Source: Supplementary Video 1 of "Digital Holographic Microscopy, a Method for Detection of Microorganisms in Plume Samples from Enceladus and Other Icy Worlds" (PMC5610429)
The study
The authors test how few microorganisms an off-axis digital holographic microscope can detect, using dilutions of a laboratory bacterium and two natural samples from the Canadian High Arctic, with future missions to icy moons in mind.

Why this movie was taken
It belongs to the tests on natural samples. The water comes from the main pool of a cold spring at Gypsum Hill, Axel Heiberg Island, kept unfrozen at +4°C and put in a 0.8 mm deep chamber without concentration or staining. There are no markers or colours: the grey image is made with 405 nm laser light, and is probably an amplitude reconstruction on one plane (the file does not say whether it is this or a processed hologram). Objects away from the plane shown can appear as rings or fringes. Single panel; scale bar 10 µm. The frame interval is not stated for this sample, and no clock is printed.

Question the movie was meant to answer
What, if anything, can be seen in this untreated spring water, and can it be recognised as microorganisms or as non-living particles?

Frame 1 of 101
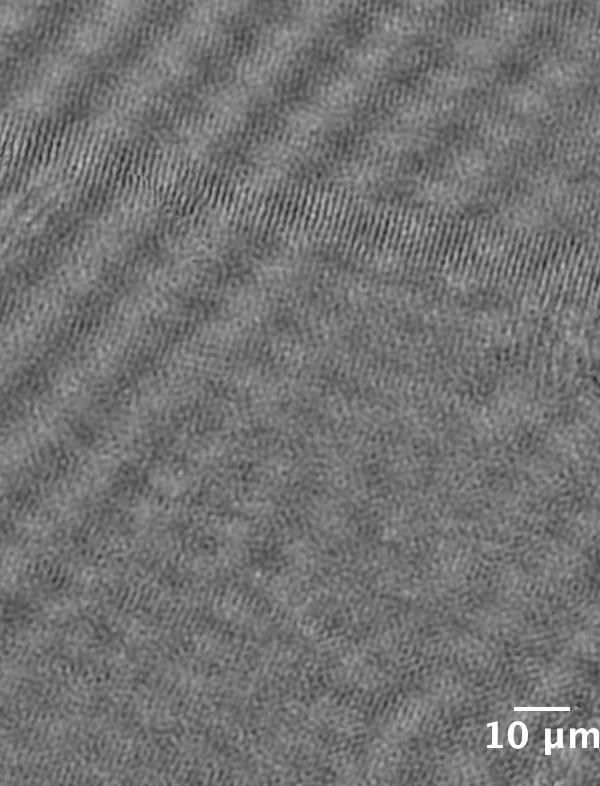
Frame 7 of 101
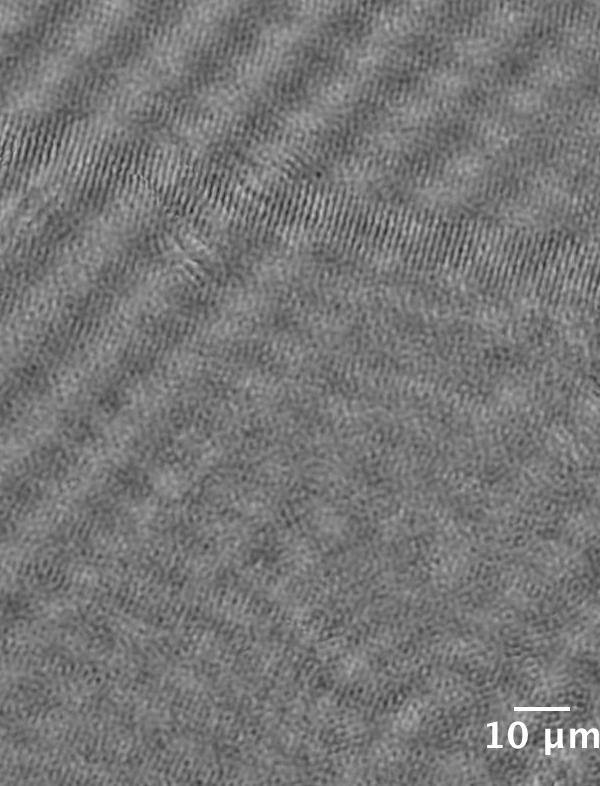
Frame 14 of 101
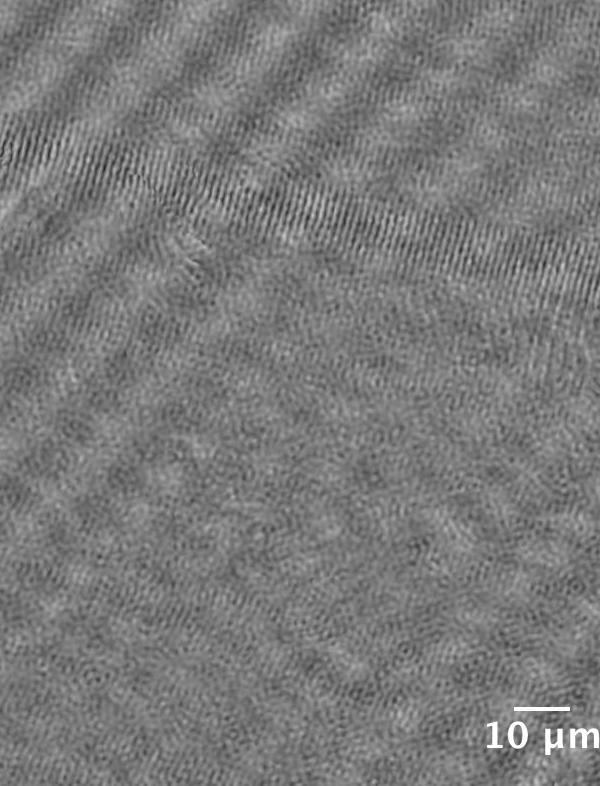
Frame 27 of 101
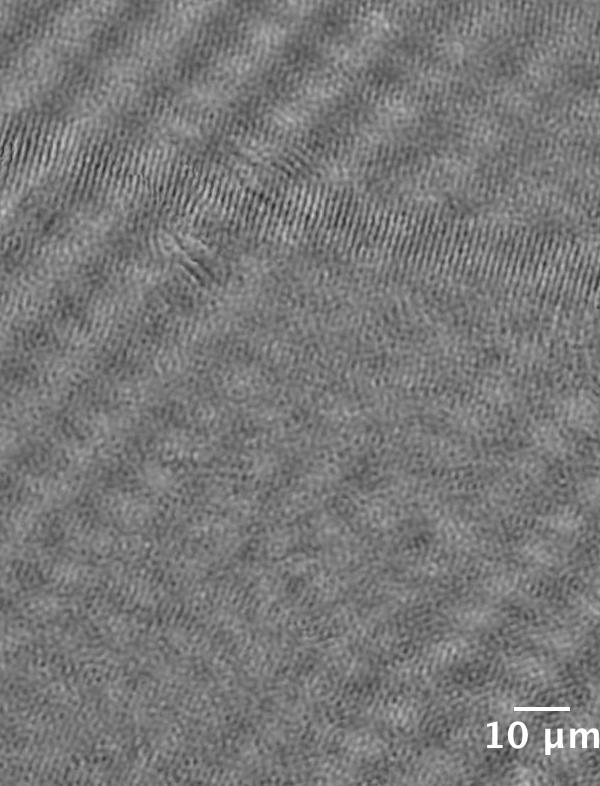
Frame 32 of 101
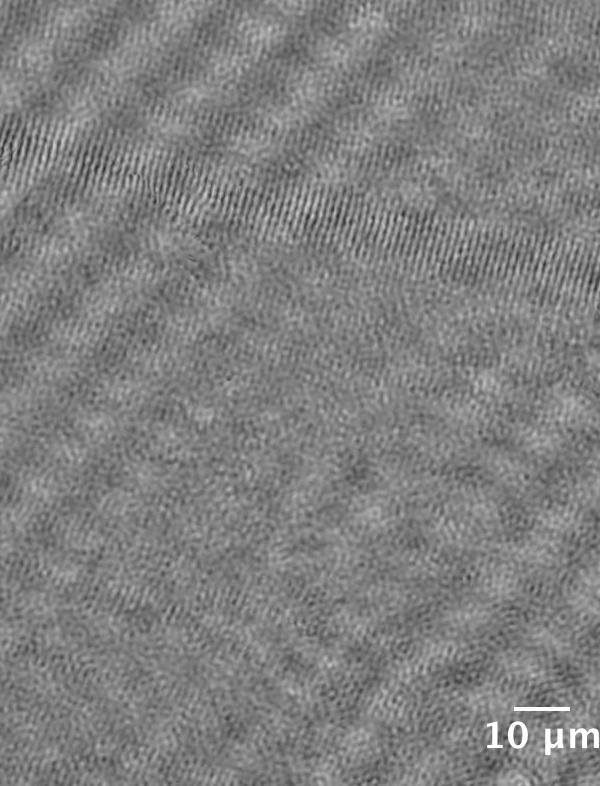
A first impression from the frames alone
One bacterium-sized particle travels tens of micrometres on a nearly straight course while staying close to the same focus. The earlier notes track one bright spot over about 53 µm with about 1 µm of sideways wander and no reversal. In the sheets it is seen best as a compact spot at frames 41-43, 71-74, 83, 94 and 99. A micrometre-sized object that travels this far without blurring into large rings must be moving mostly within the focal plane. Away from the timing jumps, its pace in the notes stays near 0.3-0.5 µm per frame. This fits a weak current, or sinking if the chamber was tilted or upright. It also allows a slow, smooth swimmer near a wall. This is the only object in the sample with a persistent track, so it is the best candidate for a cell, but nothing identifies it as one.

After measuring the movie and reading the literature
One speck's straight track: swimming or drifting?
One bacterium-sized bright speck in Arctic spring water really does travel about 53 micrometres on a nearly straight, gently bent course, and the paper presents such motion as swimming, but this one track does not settle whether it swam or was carried by a slow current.

The speck is real. In this one movie of untreated Gypsum Hill water, one bright spot rises about 52 µm and shifts about 4 µm right. It exceeds 4 SD in 59 of 65 distinct frames, and 4 of 4 frame shuffles destroy the track. Aligned averages show a compact core with arcs that strengthen late, so it stays near focus while shifting slightly. The background texture does not move with it. The first reader's description stands with corrections: 36 frames are repeats, and sideways range is 4.2 µm rather than 1 µm.

The source paper already claims this motion, citing this video and Fig. 4b for cells identified by their swimming. So the question is whether this track shows swimming, and the needed test, a flow marker at the same depth, could not be run: no companion was found, in a search that barely saw the known particle in 1 of 4 windows.

The path gives mixed evidence. For passive drift: no turn-back, a narrow heading range, and a short-time jiggle of about 0.35 µm²/s, inside the spread of five glacier-ice particles. Simulated small swimmers that reorient quickly almost never stay this straight. Against steady drift: the course bends slowly more than diffusion predicts, with only 1-2% of simulations reaching the measured ratio. The pace looks steady only after removing 13 large steps, of which 6 coincide with background jumps and are probably skipped holograms; 7 are unexplained. A slow, long-persistence swimmer or an unsteady current would account for the bend. My attempt to calibrate the test on the glacier-ice swimmer failed because its track was too noisy.

Context leans mildly to drift. The same laboratory reported drift in most field recordings and recognised bacterial swimming by greater speed, upstream motion or reversals; this track shows no reversal and upstream cannot be judged. By eye about 7 of 9 tracks in Fig. 4b run near vertical and 3 of 3 long tracks in Fig. 4c share a time order, though a bright diagonal track does not fit one current, and taxis would also align tracks.

I put drift at about 47%, slow swimming 40%, settling 8%, the rest 5%. What is seen is one persistent mover; its cause and identity are untested. Reconstructing other depths from the same holograms, with true times and a killed control, would decide. The finding is already in the paper; what remains is a modest caution about one track.

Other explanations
(1) Slow smooth swimmer, as the paper says (about 40%). For: the slow bend, possible speed bursts, a bright diagonal track in Fig. 4b; simulated swimmers with rotational diffusion 0.005-0.02 rad²/s fit acceptably. Against: freely turning swimmers at 0.15 rad²/s or more stay this straight in 0.5% of 400 runs by range and none by heading; no turn or upstream run is seen. A swimmer guided by a wall or gradient is not excluded. (2) Sinking or rising (about 8%). If D = 0.35, radius is about 0.6 µm and a sulphur grain would settle at about 0.9 µm/s (my calculation), below 3.4 µm/s; orientation, clock and D are uncertain. (3) Other, including frame-time or tracking errors that mimic the bend (about 4%). (4) Unrelated speckle or image motion (about 1%): against it, shuffles, aligned patches and kymograph, zero background shift.

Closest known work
Nearest: PMC5610429 (opened), the source, which reports this movie as swimming; left as new is only a path measurement and the caution that 1 track does not separate swimming from drift. PMC4728210 (opened, passages): same group; most recordings drifted, 405 nm bacteria bright in amplitude, swimming told apart by greater speed, upstream motion or reversals, occasional swimming about 5 µm/s; other samples. PMC9069135 (opened, passages): where thermal drift was significant, only cells moving against it were tracked; killed controls; B. subtilis. PMC8401815 (opened, passages): subtracts uniform drift and uses Brownian motion and settling; nonmotile particles. PMC10494364 (opened, passages): Thiomicrorhabdus at Gypsum Hill; passages gave nothing on swimming.

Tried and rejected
Positive control failed: applying the wander test to the Video 2 swimmer gave a noisy track (42 points, 8.6 µm range, implausible one-step variance), so it cannot show whether the test separates swimmers from drift. An earlier selection of 26 of 27 strong points gave 0.55 µm rms; only its speed, about 14 µm/s at an assumed 6.67 fps, agrees in both. Skipped frames as the cause of all large steps: supported for 6 of 13 only. On a uniform clock, simulations matched the number of large steps (13) but not the largest (3.5 µm). Shift-and-add search for companions: 0 accepted, but it barely saw the known track in 1 of 4 fine windows. Coarse fringes creep left about 1 px per distinct frame, not up. First tracker's 8 px step limit was too small and was replaced. Literature search for Thiomicrospira swimming speed found nothing useful.

